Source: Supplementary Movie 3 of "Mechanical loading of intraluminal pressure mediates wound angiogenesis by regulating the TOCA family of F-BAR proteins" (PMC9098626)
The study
The authors injure blood vessels in the skin of living adult zebrafish and in larvae, film what the vessels do afterwards, and ask how blood flow and the mechanical forces it produces affect endothelial cells after wounding. They also use a microfluidic model of human endothelial sprouts.

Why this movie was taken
It follows a single injured capillary in the trunk skin of an anaesthetised adult Tg(kdrl:EGFP) fish, so that the two cut ends can be compared. A scale was removed and the capillary severed with a microsurgical needle; the injured portion was about 560 µm long. EGFP (shown in white) marks endothelial cells; the network also includes vessels without circulating red cells. Single panel, confocal z-projections, taken every 12 h from 0.6 to 72 h after injury; the printed clock (h:min:s:ms) runs from 0 to 72 h. The downstream cut end, relative to blood flow, is on the upper side. Yellow scale bar 50 µm.

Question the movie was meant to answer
What does each end of a severed capillary do over the three days after injury?

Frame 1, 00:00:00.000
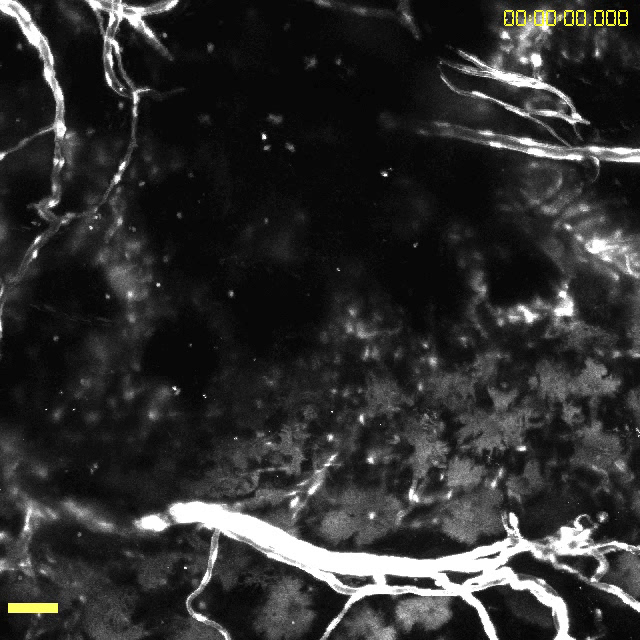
The system is the capillary network of adult trunk skin, where kdrl-driven EGFP marks the endothelial cells that form the tube walls. Normally these cells line a continuous lumen, held together by junctions, and sense both the shear of flowing blood and the outward pressure on the wall. Cutting a capillary probably changes those forces unequally: the upstream stump still faces arterial pressure but leads nowhere, while the downstream stump loses its supply. Each end must seal, and endothelial cells must then migrate, and probably divide, to rebuild the missing stretch. The experiment asks whether the two ends do this equally.

About half an hour after injury, the capillary is broken and repair has not visibly begun. On the upper, downstream side, a straight, bluntly tapering stump leaves a branching trunk beside a small loop of slender vessels and points across the wound. On the lower, upstream side, a stub about 35 µm long rises from the bright vessel bundle, with two strands beside each other and a gap at the tip, as a freshly opened end might look. These two ends lie about 560 µm apart, which matches the length of the injury, so they are very probably the two cut ends. Between them there are only scattered specks, perhaps endothelial remnants or debris, and neither end shows a clear sprout.

Other vessels also fade at the wound margin, including a broad one on the upper side and the very bright lower one, which continues dimly beyond its apparent end; these may simply leave the imaged depth. The dim, lobed patches are probably autofluorescent pigment cells. Blood itself is unlabelled, so flow cannot be read directly.

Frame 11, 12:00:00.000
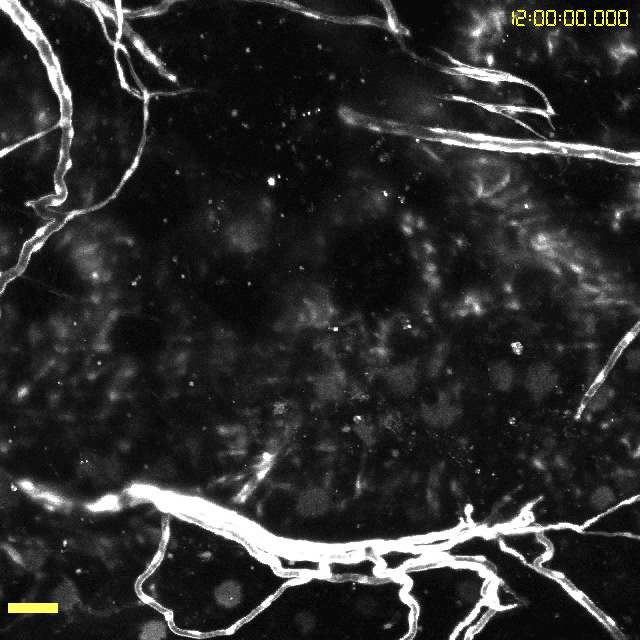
Twelve hours on, the capillary is still open, with no endothelial bridge and almost no elongation at either cut end. The delay is probably not for want of a signal: in zebrafish larvae, endothelial Erk activity rises within 15 minutes of vessel wounding (PMC8175085). The cells may be spending this period sealing the stumps and preparing to migrate.

The downstream stump is brighter and has a firmer, rounded end with one very fine process, which suggests that it has sealed. It has advanced by 15 µm at most relative to the loop beside it, within what a change of depth could produce. The upstream stub has become shorter, from about 35 to 26 µm: one of its two strands has shrunk to a tiny spike and the other ends in a bulb. Its cells have probably retracted or been lost rather than sprouted. The two ends are about 50 µm closer, but the vessel junctions behind them have approached by the same amount, so the skin itself has moved, through wound contraction or a change of posture.

At the wound's flank, another capillary now ends bluntly, facing a faint piece that rises from the lower network about 90 µm away. It may be a second severed vessel, partly outside the field before. The tangled loops near that faint piece have become short spikes.

The lobed autofluorescent cells now appear as smaller, rounder patches, probably because pigment cells, perhaps xanthophores, drew their pigment inward, a response separate from vessel repair.

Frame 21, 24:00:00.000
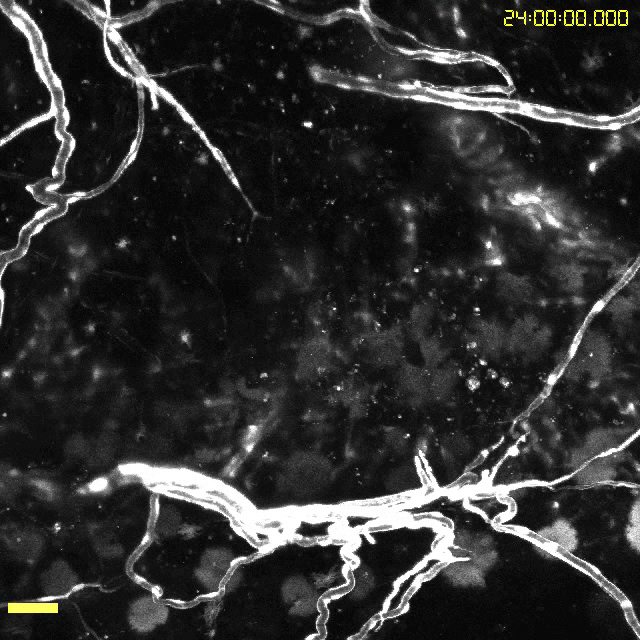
The repair has moved into active elongation, and the two cut ends now differ. On the upper, downstream side, endothelial cells have driven a sprout out of the stump and about 165 µm into the wound since the last view. Averaging about 14 µm/h, this points to collective migration, with division possibly adding cells. The sprout is thick near the stump, with brighter swellings that are likely endothelial cell bodies, and it tapers to fine forked processes, probably tip-cell filopodia. A second, blunt spur about 25 µm long leaves its base, perhaps a competing sprout or the remains of the old stump end.

The lower, upstream side gains far less: its stub is about 40 µm long, little more than the stub left by the cut, though longer than at 12 h. It consists of two prongs, probably two strands lying together, at least one with a grey core. Pressure behind a dead end may restrain migration, but neither pressure nor flow is measured here.

At the wound's flank, the other open capillary repeats the pattern. Its upper tip has advanced nearly 60 µm relative to the lower network and the facing lower piece about 20 µm, leaving them some 15 µm apart in projection. They have not clearly joined.

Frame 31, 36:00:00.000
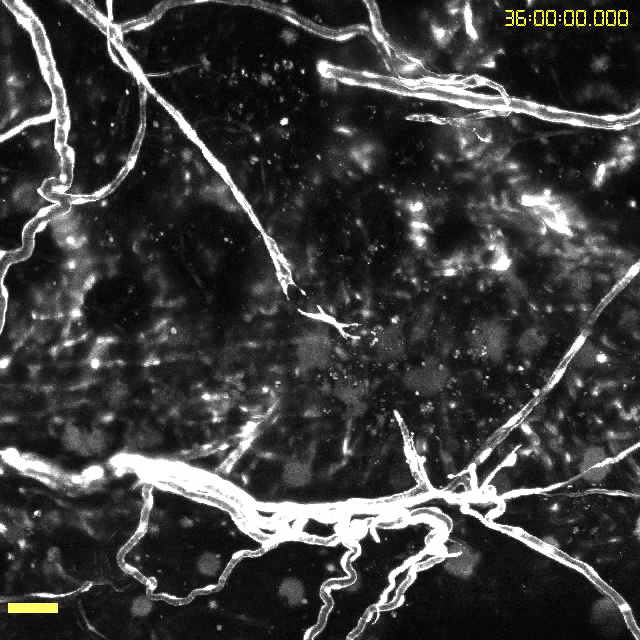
The downstream end is still elongating, led by a migrating endothelial front. Its connected stalk has gained about 90 µm, roughly 7 to 8 µm/h, and splays at its end into two pointed processes. Beyond a gap of about 15 µm lies a branched, spindle-shaped endothelial piece some 70 µm long. If this piece belongs to the sprout, the front has advanced about 160 µm, or 13 µm/h, close to its earlier pace. It is probably a tip cell pulling ahead, either detached or still joined by a process too thin or deep to see. The short spur at the sprout's base is gone, so that side process was probably withdrawn or absorbed.

On the lower, upstream side, the projection has about doubled to 85 µm and now tapers to a single point with small side spurs. Growth there is slower but not blocked, so any pressure restraint is partial. About 80 µm still separates it from the leading downstream piece.

At the flank, the upper tip and the facing lower piece have become one smooth vessel with paired walls, so these two ends have probably anastomosed. Its lowest stretch is dim where it passes behind the spikes, and neither a continuous lumen nor flow can be confirmed.

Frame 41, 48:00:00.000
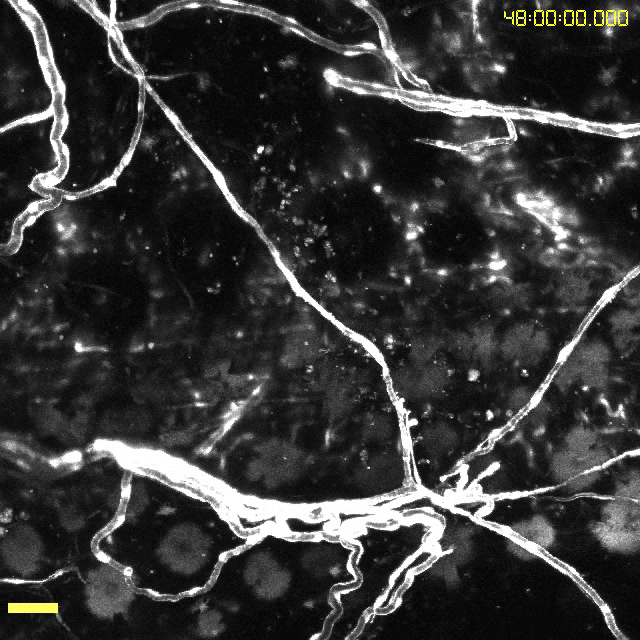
The endothelial cells have closed the gap: the downstream sprout and the upstream projection now form one continuous vessel, so anastomosis probably occurred during this interval. Short spurs stand about 70 to 90 µm above the upstream junction, near the projection's former tip, and may be leftover tip-cell processes. If these mark the meeting point, the downstream cells crossed nearly all of the remaining 80 µm and built roughly 410 of the 490 µm that now run between the loop at the downstream base and the upstream junction. At the earlier pace, 80 µm would take about six hours, but the moment of contact was not captured.

The spindle-shaped piece seen ahead of the sprout now lies within the vessel's path, favouring a leading cell that stayed connected or rejoined. Most of the downstream-built stretch is a thin, bright cord, perhaps collapsed or not yet hollow. The upstream stretch has a greyer core in its lower part, suggesting a lumen, and a separate thin strand runs beside it down to the junction, probably the second of the two prongs seen there earlier. In zebrafish embryos, tip cells that touch through filopodia form a junctional ring around a luminal pocket that later joins the main lumen (PMC8380458); neither such junctions nor flow can be confirmed here.

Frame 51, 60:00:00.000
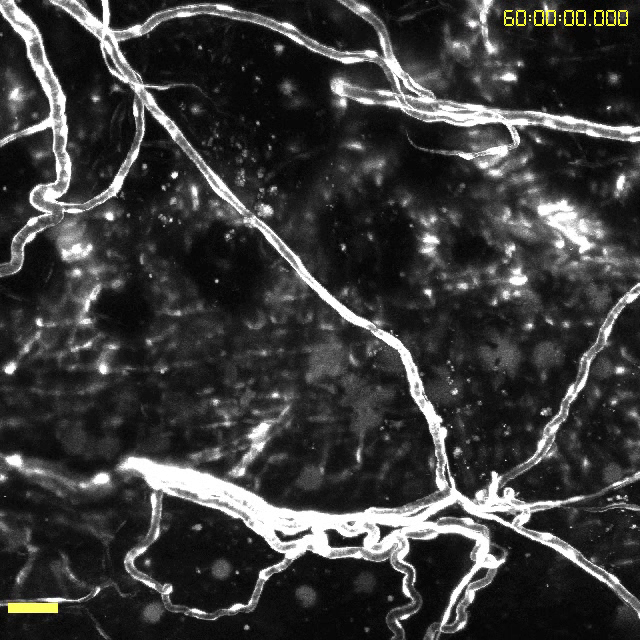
The repair has shifted from elongation to maturation: endothelial cells appear to be opening the new vessel into a tube, and they do so first at its two ends. The roughly 240 µm nearest the downstream base, a thin cord 12 h ago, now shows paired walls around a darker core and has widened from about 8 to 12 µm. The short upstream stretch is also hollow-looking down to its junction. Between them, about 100 µm of the middle is still a solid, bright cord, followed by small separate dark pockets and a solid patch at the former meeting point. The core therefore seems to extend inward from the segments already connected to the network. In other vessels, blood pressure from connected segments helps expand lumens as cells rearrange, and that is plausible here, though flow remains unseen.

The spurs near the meeting point have shrunk to one or two rounded stubs, consistent with former tip cells withdrawing processes after contact. A thin second strand still runs beside the upstream stretch.

The flank vessel has likewise become more evenly tubular, and it is visibly wavier than 12 h ago. Its lower end passes out of clear view beside the spikes, some of which are shorter or curled, suggesting retraction or remodelling.

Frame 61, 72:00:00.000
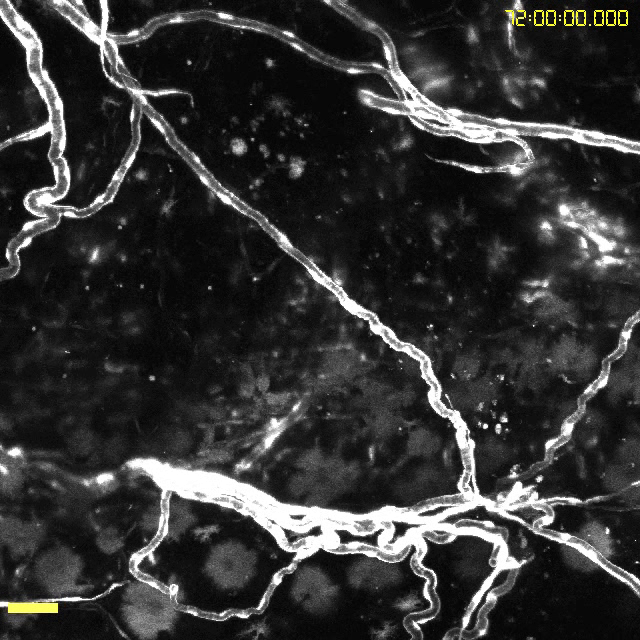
The repair is maturing further: the endothelial cells now line a more tubular vessel, and the core has spread into much of the middle stretch that was solid at 60 h. Two short stretches remain uniformly bright, one of about 30 to 40 µm in the middle and one of similar length at the presumed meeting point. Thick cell bodies or a still-closed lumen could produce them, so full lumen continuity and flow remain unproven. One fine spur and a rounded stub persist near the meeting point, and the thin second strand still lies beside the upstream stretch.

The lower half of the new vessel has also become wavier, although the distance between its two junctions has not shortened. The vessel is therefore slightly longer, by about 10 to 15 µm, roughly 2 to 3%; much of that matches the junctions moving apart, and only a small part is extra length taken up as waves. Cell division, rearrangement or internal pressure could each contribute, as could local tissue movement. The flank vessel, already wavy at 60 h, shows slightly more of the same, so the cause may not be specific to the repair. Its lower end still fades beside the stubby spikes without a clear junction.

Pigment cells appear broad and lobed again, probably from pigment redispersal. Over three days, the downstream end elongated far more, while the upstream end contributed a short projection.

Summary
Endothelial cells form the capillary wall and sense the shear of flow and the pressure inside the vessel. Severing the capillary probably changed those forces differently at its two ends, but neither force is visible here.

At 0 h a blunt downstream stump and a short upstream stub of about 35 µm faced each other across roughly 560 µm. At 12 h neither had clearly grown: the downstream stump gained 15 µm at most, and the upstream stub had shortened to about 26 µm. By 24 h the downstream stump had sent out a sprout of about 165 µm with fine forked processes at its tip, probably a migrating tip cell. By 36 h its connected stalk had gained about 90 µm more and a leading piece lay about 160 µm ahead of the 24 h tip, while the upstream projection reached about 85 µm.

By 48 h the two formed one continuous vessel, so they probably anastomosed between 36 and 48 h. A darker core between paired walls appeared first toward both ends by 60 h and spread into the middle by 72 h, suggesting lumen opening inward from the connected segments. Short solid stretches remain, so full continuity and flow are unproven.

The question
After a lag of at least 12 h, the downstream end elongates early and does most of the repair, while the upstream end first shortens, then extends modestly and meets it. The 12 and 24 h frames show about 165 µm of downstream growth while the upstream stub ends little longer than at 0 h. The 24 and 36 h frames give about 160 µm of downstream advance, if the leading piece is counted, against 45 µm upstream. The 48 h frame shows the join, and 60 and 72 h show the vessel becoming tubular. If spurs mark the meeting point, downstream cells built roughly 410 µm and the upstream end added about 50 µm to its stub.

The movie answers clearly for unequal elongation in this capillary, but only partly for the final shares, because contact fell between frames. The skin also moved: vessel junctions on opposite sides of the wound came about 50 µm closer in the first 12 h. It cannot show why the ends differ: flow direction comes from the background, and pressure is unmeasured.

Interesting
The broad vessel on the upper side keeps a blunt end throughout without bridging the wound. It may be another severed, non-sprouting end, perhaps held back by pressure, or it may dip out of the imaged depth. Confidence is low. Deeper stacks with labelled red cells or plasma tracer would separate these.

At 36 h a branched endothelial piece lies about 15 µm ahead of the downstream sprout, and the later vessel follows its path. It could be a leading cell joined by an invisible thread, or one that detached and rejoined. I am fairly sure of the gap in signal, not of true separation. Imaging every 15 to 30 min with membrane and junction reporters would test this.

The flank capillary seems to be a second break repaired the same way: its upper tip advanced further than the facing lower piece before they joined between 24 and 36 h. It becomes wavy by 60 h, and the lower half of the main vessel follows by 72 h without the repair's junctions moving closer. Added length from division or pressure is possible, as is tissue movement; in the main vessel the gain is only a few per cent. The shape change is clear, its cause is not. Nuclear tracking, EdU labelling and tissue landmarks would help.

